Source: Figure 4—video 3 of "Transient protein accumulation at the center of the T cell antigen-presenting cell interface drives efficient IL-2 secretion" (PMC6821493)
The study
The authors film primary mouse 5C.C7 T cells meeting CH27 B cell lymphoma cells, which act as antigen-presenting cells (APCs) loaded with 10 µM MCC peptide. They manipulate where adaptor proteins such as LAT localise by fusing them to extra protein domains, and also measure IL-2 output.

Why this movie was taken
It is the example for one of three LAT fusions. The T cell is retrovirally transduced with LAT fused to the PLCδ PH domain and GFP. CD28 costimulation is blocked with anti-CD80 plus anti-CD86 (10 µg/ml each). Top: differential interference contrast (DIC) image. Bottom: matching top-down maximum projection of the 3D GFP signal from spinning disk confocal microscopy, in rainbow false colour (blue low, red high). Only transduced T cells carry the GFP fusion; the APC does not. Images were taken every 20 s at 37°C and are played at two time points per second, so file frames repeat. No clock or scale bar is visible in the frames supplied.

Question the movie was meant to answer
Where in the T cell is the LAT fusion found over time, before and after contact with an APC, when costimulation is blocked?

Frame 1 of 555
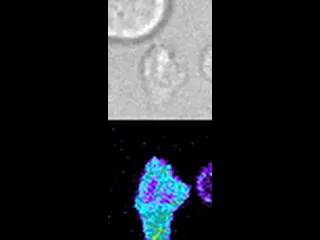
A T cell carrying LAT fused to the PLCδ PH domain and GFP is close to a much larger round cell, probably a peptide-loaded CH27 APC, which has no GFP signal. LAT is a membrane-anchored adaptor. When the T cell receptor recognises MCC peptide on MHC, ZAP-70 phosphorylates LAT, which then gathers PLCγ1, Grb2 and Gads–SLP-76 to drive calcium and Ras signalling towards IL-2. In other work, LAT also occupies intracellular vesicles; in this same 5C.C7–CH27 system, blocking CD80 and CD86 impairs sustained central signalling, the pattern LAT belongs to, and strongly reduces recruitment of a PLCδ PH PIP2 sensor to the interface [PMC4523178]. Here CD80 and CD86 are blocked, so the question is where LAT goes when that PIP2-binding domain is added to it.

The T cell appears to be still searching: it is elongated, with a pointed end towards the APC and a broad tail, a migratory shape, and no flattened interface is visible. LAT-PH-GFP covers the cell without enrichment at the APC-facing tip; the strongest signal lies in the tail, probably the uropod, where vesicles or tightly folded membrane may gather. Dimmer patches in the cell body probably mark the nucleus. A neighbouring, weakly expressing cell has a brighter rim, consistent with plasma membrane localisation.

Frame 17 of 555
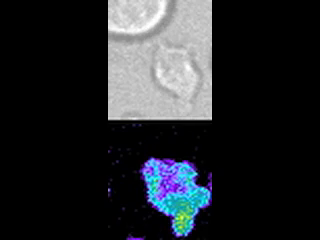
The T cell has remodelled its front and pulled in its tail, and appears to be still searching beside the APC. Within one imaging interval, about 20 s, its pointed front has become a broad, uneven edge, with one corner reaching towards the APC, while the body has slipped sideways and bulges on the flank that faces away. This is probably actin-driven protrusion on more than one side, while actomyosin contraction shortens the rear into a compact uropod. No flattened interface is evident, so a stable synapse has probably not formed.

LAT-PH-GFP is now more polarised away from the APC: the front and centre are dimmer, while the narrow uropod carries the strongest signal. In other work, PIP2-producing kinases and PIP2-binding ERM proteins are enriched in the T cell uropod [PMC3757496, PMC3619129], so the PLCδ PH domain could favour this site. Clustered LAT vesicles or tightly folded tail membrane could give the same pattern. Either way, the added domain alone does not concentrate LAT at the APC-facing front before a stable contact.

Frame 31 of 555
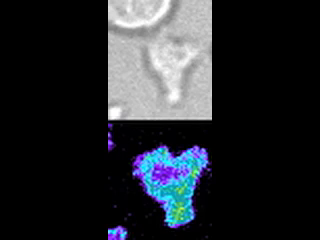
The T cell is advancing on the APC and probably makes its first touch here. In a single 20 s step its front has spread into two lobes, the nearer one reaching the APC's edge, while the body tapers into a narrow uropod and the bulge on its flank has gone. This fits actin-driven lamellar protrusion at the front with actomyosin squeezing the rear. The cell has not flattened along the APC, so this looks like probing rather than an established synapse.

LAT-PH-GFP now outlines the front lobes more clearly, but is not concentrated where the cell meets the APC. The strongest signal still runs through the uropod, with further spots just behind a compact dim region that is probably the nucleus. In other migrating T cells, the centrosome, Golgi and recycling vesicles sit behind the nucleus, so these spots may be vesicular LAT. That signal has not shifted towards the APC, so any touch has not yet redirected the LAT pool.

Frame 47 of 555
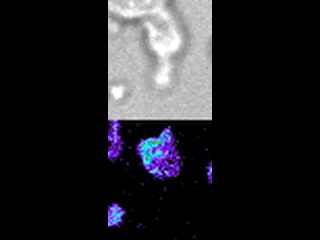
The T cell now engages the APC over a broader area, probably the start of a conjugate. Its front meets the APC's lower edge and a protrusion extends along the APC's flank, while the rear narrows to a thin neck and knob-like uropod. Actin-driven spreading at the front and myosin contraction behind would explain this shape. Contact is clearer here than at frame 31, when only the edge of one lobe could have been touching.

LAT-PH-GFP is now relatively brightest at the front corner facing the APC and down the adjoining flank, so it is only partly at the interface. This could be early recruitment of membrane LAT to engaged T cell receptors, or membrane and vesicles carried forward.

Caution is needed: the cell's total signal has dropped sharply and the uropod, previously brightest, is nearly dark although DIC still shows it. LAT loss within about 20 s is implausible, and neighbouring labelled cells have not dimmed, so part of this cell probably lay outside the imaged depth. The front-to-rear difference therefore cannot yet be trusted as a redistribution.

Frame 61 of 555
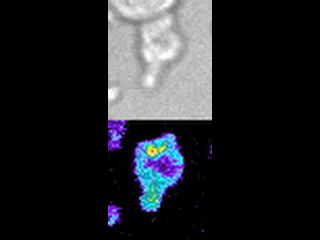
The T cell now appears to be forming a conjugate: its front has broadened and flattened along the APC's edge, fitting actin-driven spreading after receptor engagement. It still keeps a narrow neck and knob-like uropod, so its migratory polarity is not yet lost.

LAT-PH-GFP is now concentrated most strongly in a compact focus with a short arm, just behind the contact and in front of the dim, probable nucleus, about a fifth of a cell diameter inside the edge. This appeared within about 40 s of the first possible touch. In other T cells membrane LAT clusters at contact within seconds, and LAT-associated vesicles first arrive after about 30–60 s [PMC5964120]; the centrosome takes about 6 min to cross killer T cells [PMC4448150]. A full swing of the centrosome is therefore less likely than membrane LAT in a tilted, folded or invaginated contact, perhaps with the first vesicles. In this same cell pairing, an undulating contact, a transient invagination and a deep actin-rich lamellum are known [PMC4523178].

The remaining LAT covers the cell surface, with a second, weaker pool still in the uropod. That signal's return supports poor depth coverage as the cause of its absence at frame 47, so LAT is only partly redirected.

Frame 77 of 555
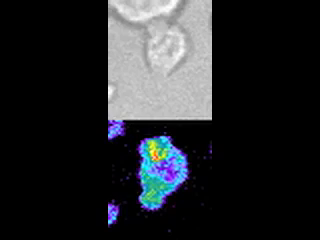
The T cell stays engaged with the APC, but its contact is not spreading further. In one roughly 20 s step its front narrows into a lobe pressed against the APC, while the body behind stays broad. The synapse is probably still immature, with actin protrusion and retraction competing at its edges. The uropod fades in DIC, but LAT-PH-GFP still outlines it, so only its focus has changed; the neck has thickened and shortened, as if rear constriction is relaxing.

The front LAT pool has opened from a compact focus into a loop, with an arm reaching towards the contact. The brightest part remains deep, about a quarter of a cell diameter inside the edge and beside the dim, probably nuclear region. Contact membrane folded or drawn inward as an invagination would give a loop like this; vesicles or tubules near the contact would too, and the two cannot be separated here. The rear pool still holds substantial LAT but now lies closer to the front pool as the tail shortens, so the fusion is biased towards the APC but far from fully recruited.

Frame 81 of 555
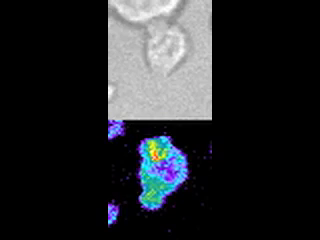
The T cell and APC show no visible change: the contact, the uropod and every patch of LAT-PH-GFP are the same as at frame 77. Because file frames repeat within each 20 s time point, this is almost certainly the same exposure shown again. It therefore does not show that the conjugate has stabilised or that the LAT pool is being held in place.

The state remains an attached T cell with LAT split between the looped pool behind the contact and a weaker pool in the rear. Whether the front pool is folded contact membrane or vesicular LAT remains open.

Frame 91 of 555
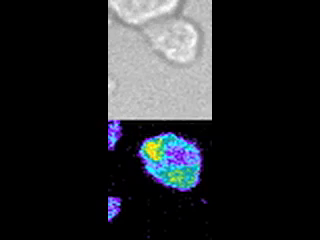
The T cell is giving up its migratory shape and settling against the APC, within about 20 s at the next new time point. Its neck and uropod have been drawn into a blunt, rounded rear that has swung sideways around the contact, and its APC-facing side now lies along a longer stretch of the APC's edge. In other T cells, receptor signalling stops migration and removes the uropod through Rac and loss of ERM phosphorylation [PMC2928276], and calcium can also arrest them; neither is measured here, so the cause is a guess. The contact, which looked stalled at frame 77, has resumed spreading.

LAT-PH-GFP's front loop has filled in to a broader patch at one end of the contact, with a lower peak. It still sits just inside the cell edge and does not line the whole interface, so folded contact membrane and nearby vesicles both remain possible. The dim, probable nucleus lies beside it. The former uropod's LAT persists in the rounded rear, so losing the uropod's shape has not sent this pool to the synapse.

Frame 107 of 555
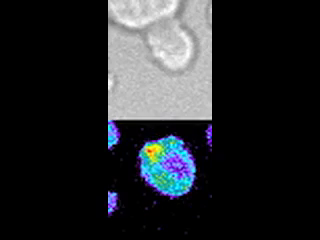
The T cell has become a smoother, rounder conjugate within about one 20 s step, its long axis now pointing more directly at the APC. The wedge that lay along the APC's flank at frame 91 has pulled in, so the contact looks slightly shorter but more squarely seated. Cortical actomyosin is probably drawing in the side protrusion while receptor-bound membrane holds on.

LAT-PH-GFP's front pool is now more compact, brighter at its peak and slightly nearer the contact edge, while the rear pool has weakened, spread and come closer to the front. This fits LAT gathering at engaged membrane, with some delivery from vesicles moving up from the rear; in other T cells vesicular LAT follows the first membrane clusters [PMC5964120]. However, movement of rear LAT to the front is unproven, because rounding also shortens the cell and could change the rear signal. The pool still occupies one end of the contact, so LAT does not line the whole interface.

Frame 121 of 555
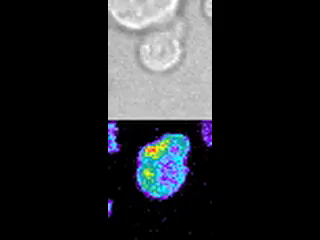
The T cell is spreading over the APC again while its body rounds up behind the contact. Within one roughly 20 s step it has pushed a thin lobe along the APC's flank, and its front edge now curves to fit the APC. This is probably a new burst of actin-driven protrusion, so the pull-in at frame 107 was a temporary retraction, not final seating.

LAT-PH-GFP's front pool has stretched from a compact patch into a band along the contact, its peak still at the same end and the new lobe only moderately bright. This is the clearest interface-aligned enrichment so far, fitting LAT at engaged membrane, vesicles just beneath it, or both. A turn bringing the interface edge-on could also contribute.

The weak, spread rear pool has gathered into a distinct, brighter focus on the cell's flank beside the probable nucleus, now only about half as far from the front pool as at frame 61. Clustered vesicles moving forward, perhaps with the centrosome, would fit, though cell shortening explains part of the approach. Until it reaches the contact, LAT recruitment remains partial.

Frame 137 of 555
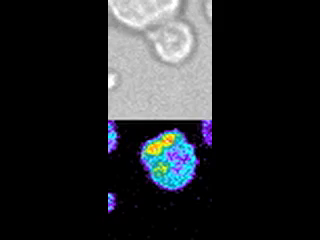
The T cell has pivoted along the APC and drawn its body up behind the newly spread front, so it is now a rounder, more settled conjugate. Within about one 20 s step, the thin lobe seen at frame 121 has been absorbed into the body, while a short point of membrane at the other end still reaches the APC. Adhesion at the front with actomyosin pulling the body forward would explain this; some of the lobe may simply have retracted.

LAT-PH-GFP now forms two nearly equal patches along the APC-facing side. The weaker part of the earlier band has strengthened as the old peak has dimmed slightly, so the enrichment covers more of the contact. Lateral spread of membrane LAT or delivery from nearby vesicles could do this, as could a change in interface tilt. The pool still has depth, so subsynaptic vesicles remain possible. The flank focus beside the probable nucleus persists, only slightly dimmer, so LAT recruitment is clearer but incomplete.

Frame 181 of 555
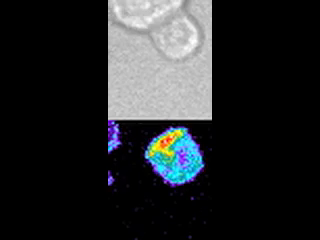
The T cell has consolidated its synapse: over about a minute its APC-facing side has settled into a broad, nearly straight contact, and the body behind is compact with no uropod. A lobe at one edge of the contact bulged out and was then drawn in, so actin still probes at the margin while the main adhesion holds.

LAT-PH-GFP's two patches fused into one brighter band within the first 20 s step. The band now runs along most of the interface, its peak near the middle. The flank focus moved forward beside the probable nucleus, joined the band a step later, and now forms a short arm behind it. This fits LAT vesicles being carried towards the synapse, probably with the centrosome, though cell rotation could contribute.

Considerable LAT still covers the rest of the cell, so without CD28 costimulation this PIP2-binding fusion is strongly, but not completely, concentrated at the interface.

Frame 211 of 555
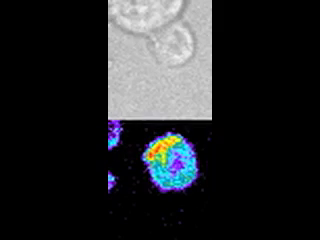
The T cell is holding its synapse while LAT shifts within it. Over about 40 s, two time points, the contact persists and no uropod re-forms, although the cell outline first becomes lumpy and then smooths into an oval. This suggests continued actin remodelling at the margins of a stable adhesion. DIC contrast also changes, so fine differences in contact shape are unreliable.

LAT-PH-GFP stays in a band along most of the interface. Its central peak first splits, with the stronger part towards one end; a step later the band is smoother and more curved, with its peak at the opposite end. Lateral movement of LAT clusters or uneven vesicle delivery could do this, as could tilting of the interface. The short arm beside the dim, probable nucleus persists but weakens slightly, so a subsynaptic vesicle pool probably remains; its emptying into the membrane is not shown. The rest of the surface still carries moderate LAT, so enrichment is sustained but incomplete without CD28 costimulation.

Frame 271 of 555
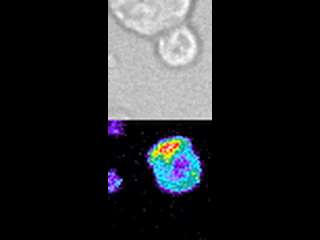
The T cell is holding its synapse and gathering LAT towards the middle of it. Over about 80 s (four new time points) the cell stays attached and compact, with no uropod. A lip of membrane at one edge of the contact overhangs the flank and then largely withdraws in the last 20 s step, so the margin is still actively remodelled.

LAT-PH-GFP first dims at the end of the contact where it peaked at frame 211. The band then thickens around two peaks, which finally merge into one brighter, near-central patch. In other T cells, actin flow carries LAT clusters inward [PMC6624021], which could explain this. The patch sits just inside the cell edge and the arm beside the nucleus has shortened into it, so vesicles crowding beneath the synapse, or a tilted interface, remain possible.

Small LAT foci flicker on the far flank from the first step and are clearest in the last, probably vesicles or folded membrane. Moderate LAT also still covers the body, so LAT is more tightly focused, but not fully recruited, without CD28 costimulation.

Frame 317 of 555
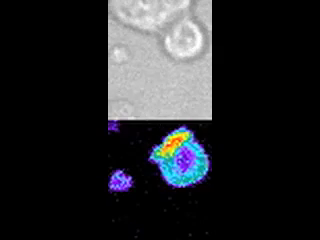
The T cell keeps a stable synapse, with LAT now spread along the contact instead of being drawn steadily into its centre. Over about 60 s (three new time points) the body stays round with no uropod. By the last step both ends of the contact project beyond the narrower body just behind it, one as a sharp point, probably local actin protrusion at the contact margin.

LAT-PH-GFP's central patch first lengthens and dims, brightens again a step later, then becomes a straighter, longer band with a lower peak. The inward gathering at frame 271 was therefore temporary. LAT clusters may be turning over and spreading laterally, though a more edge-on interface could also sharpen the band. The arm beside the compact, probable nucleus is now barely distinct, which favours LAT at or just beneath the synaptic membrane; vesicle fusion is not shown.

The far-flank focus comes and goes, so it is not a stable pool. Moderate LAT remains around the body, so recruitment is sustained but partial despite blocked CD28 costimulation.

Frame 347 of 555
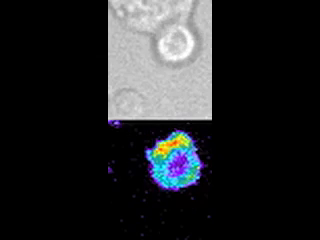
The T cell keeps its synapse while the contact edge and the LAT beneath it go on rearranging, over about 40 s (two new time points). In the first step the sharp point at one end of the contact is drawn in and the front becomes a smooth curve; in the second a small point returns there and the front turns lumpy. The body stays round with no uropod, so those projecting ends were probably short-lived actin protrusions around a lasting adhesion.

LAT-PH-GFP's straight band first bends into an arc around the probable nucleus, with its peak shifting to the end where the point withdrew. It then splits into two slightly weaker peaks, one there and one nearer the middle. Retracting membrane may have carried LAT, or clusters may be moving laterally; rotation or tilt could also contribute.

A weak far-flank LAT focus reappears, and moderate LAT still surrounds the body, so enrichment without CD28 costimulation remains sustained but partial.

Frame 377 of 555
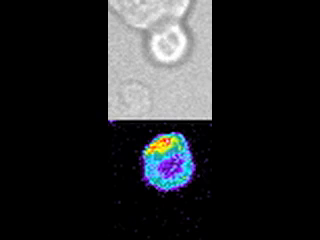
The T cell keeps its synapse through another cycle of extension and retraction at the contact edge, over about 40 s (two new time points). In the first step its front domes forward and short points flare from both ends of the contact; in the second these withdraw, leaving a smooth oval body with no uropod. Brief actin-driven protrusion around a lasting adhesion would explain this.

LAT-PH-GFP's two peaks first brighten within a thicker band set behind a rim of moderate signal. The peaks then become less separate, the highest staying near the middle, and the band lies closer to the front edge and skewed towards one end of the contact. The rim's retraction could produce this without LAT moving forward; vesicle delivery or interface tilt are alternatives. The dim, probable nucleus also broadens sideways, so the cell may have rotated.

The far-flank focus fades to a trace, again transient, but moderate LAT persists around the body. Enrichment without CD28 costimulation remains strong but partial.

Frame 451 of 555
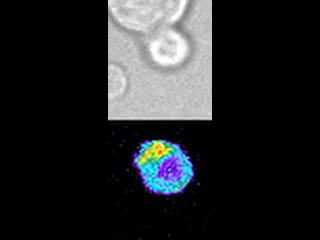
The T cell keeps its synapse over about 100 s (five new time points), while the LAT concentrated there becomes patchier and only slightly less intense. The front narrows into a shouldered dome against the APC, then flattens and extends a corner along the APC's flank, while the body stays round with no uropod. Actin-driven protrusion is probably reshaping the margin around a lasting adhesion.

LAT-PH-GFP's peak first shifts towards the end of the contact where that corner later forms. It then falls by about a tenth, is lowest at the third step and partly recovers, while the band breaks into smaller peaks and ends as a patchy wedge reaching back towards the probable nucleus. The contact's share of the cell's LAT hardly changes, so this is mainly LAT rearranging within the synapse: clusters may be breaking up and re-forming, or a tilted interface may spread the signal. Neither loss from the synapse nor internalisation is shown. The nucleus sits off to the opposite side, consistent with some rotation.

Small foci come and go at the rear. LAT enrichment therefore persists with CD28 costimulation blocked.

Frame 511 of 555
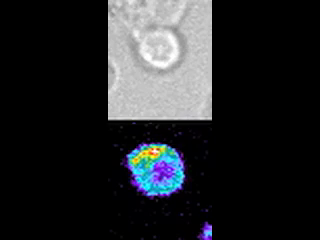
The T cell keeps its synapse and draws the LAT there into a sharper band over about 80 s (four new time points), so the patchiness at frame 451 was temporary. The body stays compact with no uropod, while a short corner at one end of the contact is drawn in and later projects again, probably from local actin protrusion. The APC's edge is now less sharp in DIC, so contact width is uncertain.

LAT-PH-GFP's patchy wedge first condenses into a brighter patch near the front edge, spreads into two peaks, then regains one dominant peak. By the last step it forms a narrower, curved band along the contact, with a weaker arm towards the corner. The peak is brighter, but the contact's share of the cell's LAT ends about where it began, so LAT is probably re-clustering at engaged receptors more than newly arriving; a more edge-on interface could also narrow the band.

The rear focus has faded, but moderate LAT still surrounds the body. Without CD28 costimulation, enrichment fluctuates yet persists, still partial.

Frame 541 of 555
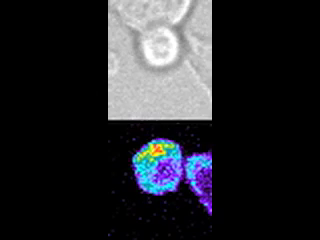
The T cell holds its synapse while a second T cell moves in beside it, over about 40 s (two new time points). The newcomer carries LAT-PH-GFP, so it is also transduced, though dimmer. Its leading margin advances a little more than one T cell diameter, and it comes up against the first cell's flank, close to the APC, as a flat, elongated cell. The conjugate hardly moves meanwhile, so this is real and fast migration, perhaps also drawn to this APC.

In the attached cell, LAT-PH-GFP first tightens to one peak in a wedge behind a notched front. The front then smooths as the corner withdraws, and the peak broadens and weakens slightly, with side arms along the contact. This resembles the earlier fluctuations, from LAT clusters rearranging or the interface tilting.

Neither T cell shows a comparable LAT focus where they adjoin, so strong enrichment stays on the APC side of the attached cell. That agrees with recruitment by engaged receptors but tests it only weakly, because the two T cells have just come together. Recruitment remains partial without CD28 costimulation.

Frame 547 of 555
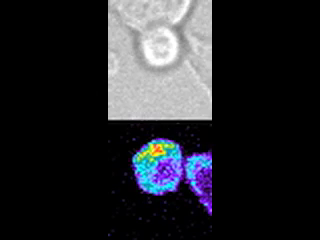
The T cell, its APC and the neighbouring T cell show no visible change: the contact, the rounded body and every patch of LAT-PH-GFP match frame 541. This is almost certainly the same 20 s exposure repeated, so it does not show that the LAT peak is being held in place or that the newcomer has stopped moving.

The last real state is still an attached T cell with LAT concentrated on its APC-facing side, in or just beneath the synaptic membrane, and moderate LAT around the rest of the body despite blocked CD28 costimulation.

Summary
A T cell recognising MCC peptide on an APC stops migrating, spreads into a synapse and concentrates LAT there to relay receptor signals. Times are inferred from 20 s steps of 15 file frames; at frame 47 part of the cell probably lay outside the imaged depth. The T cell begins elongated, with LAT-PH-GFP strongest in its tail (0–40 s). By about 1 min it engages the APC, and by 80 s LAT is concentrated in a focus just behind the contact, while the uropod persists. The uropod is drawn in by about 2 min. LAT then extends along the interface, forming two patches at 3 min and one band by 4 min, as the rear pool moves forward and joins it.

From then until about 12 min the synapse holds. The band repeatedly splits, merges and changes shape, but its enrichment over the body stays nearly constant, about twofold on the display scale. Moderate LAT stays around the body. Receptor engagement probably drives this reorganisation, with actin reshaping the contact edge, but neither was measured.

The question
The movie answers this partly. Before contact, the fusion covers the T cell and is strongest in the tail, not at the APC-facing front (frames 1–31). After contact, it becomes strongest behind the contact (61–77), then along the interface (137, 181), and stays enriched there to the end despite CD80/CD86 blockade (347, 547). Enrichment is clear but incomplete.

This persistence is notable. In the same cell pairing, blockade impairs sustained central signalling, the pattern LAT belongs to, and strongly reduces recruitment of a PLCδ PH sensor on its own [PMC4523178]. In single companion cells under the same blockade, the LAT V3 fusion was more completely recruited (about 3.5-fold) and the LAT Vav fusion similar to this one. Those are one cell each on separate display scales, and none is unmodified LAT under blockade, so what the PH domain contributes is not shown. Membrane LAT cannot be separated from vesicles just beneath it in a top-down projection, and the first touch is uncertain.

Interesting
First, LAT-PH-GFP favours the tail before contact. The PH domain may follow PIP2 there, since PIP2-producing kinases occupy T cell uropods [PMC3757496], or LAT vesicles may gather there. The enrichment is clear; its cause is unsure. The companion V3 and Vav cells are rounded before contact, so they do not test it. Comparing unmodified LAT, a PIP2-binding mutant and a PH-only reporter in migrating cells would.

Second, LAT may reach the synapse in two phases. A front pool appears by 80 s while the rear pool still lies in the uropod; the rear pool then closes on it and joins the band by about 220 s (frames 61–166). Elsewhere, membrane LAT clusters first and vesicles follow [PMC5964120]. The order is fairly clear, vesicle identity only moderately likely, and cell shortening or rotation could mimic transport. Imaging centrosome, Rab and plasma membrane markers in 3D, with dynein inhibited, would test this.

Third, synaptic LAT changes shape while its total share holds steady, including when it turns patchy at 10 min. Clusters may turn over while receptor engagement continues. The reshaping is clear, but tilt could cause part of it. Quantifying interface LAT in 3D with a membrane reference, plus FRAP and calcium imaging, would show whether signalling follows it.

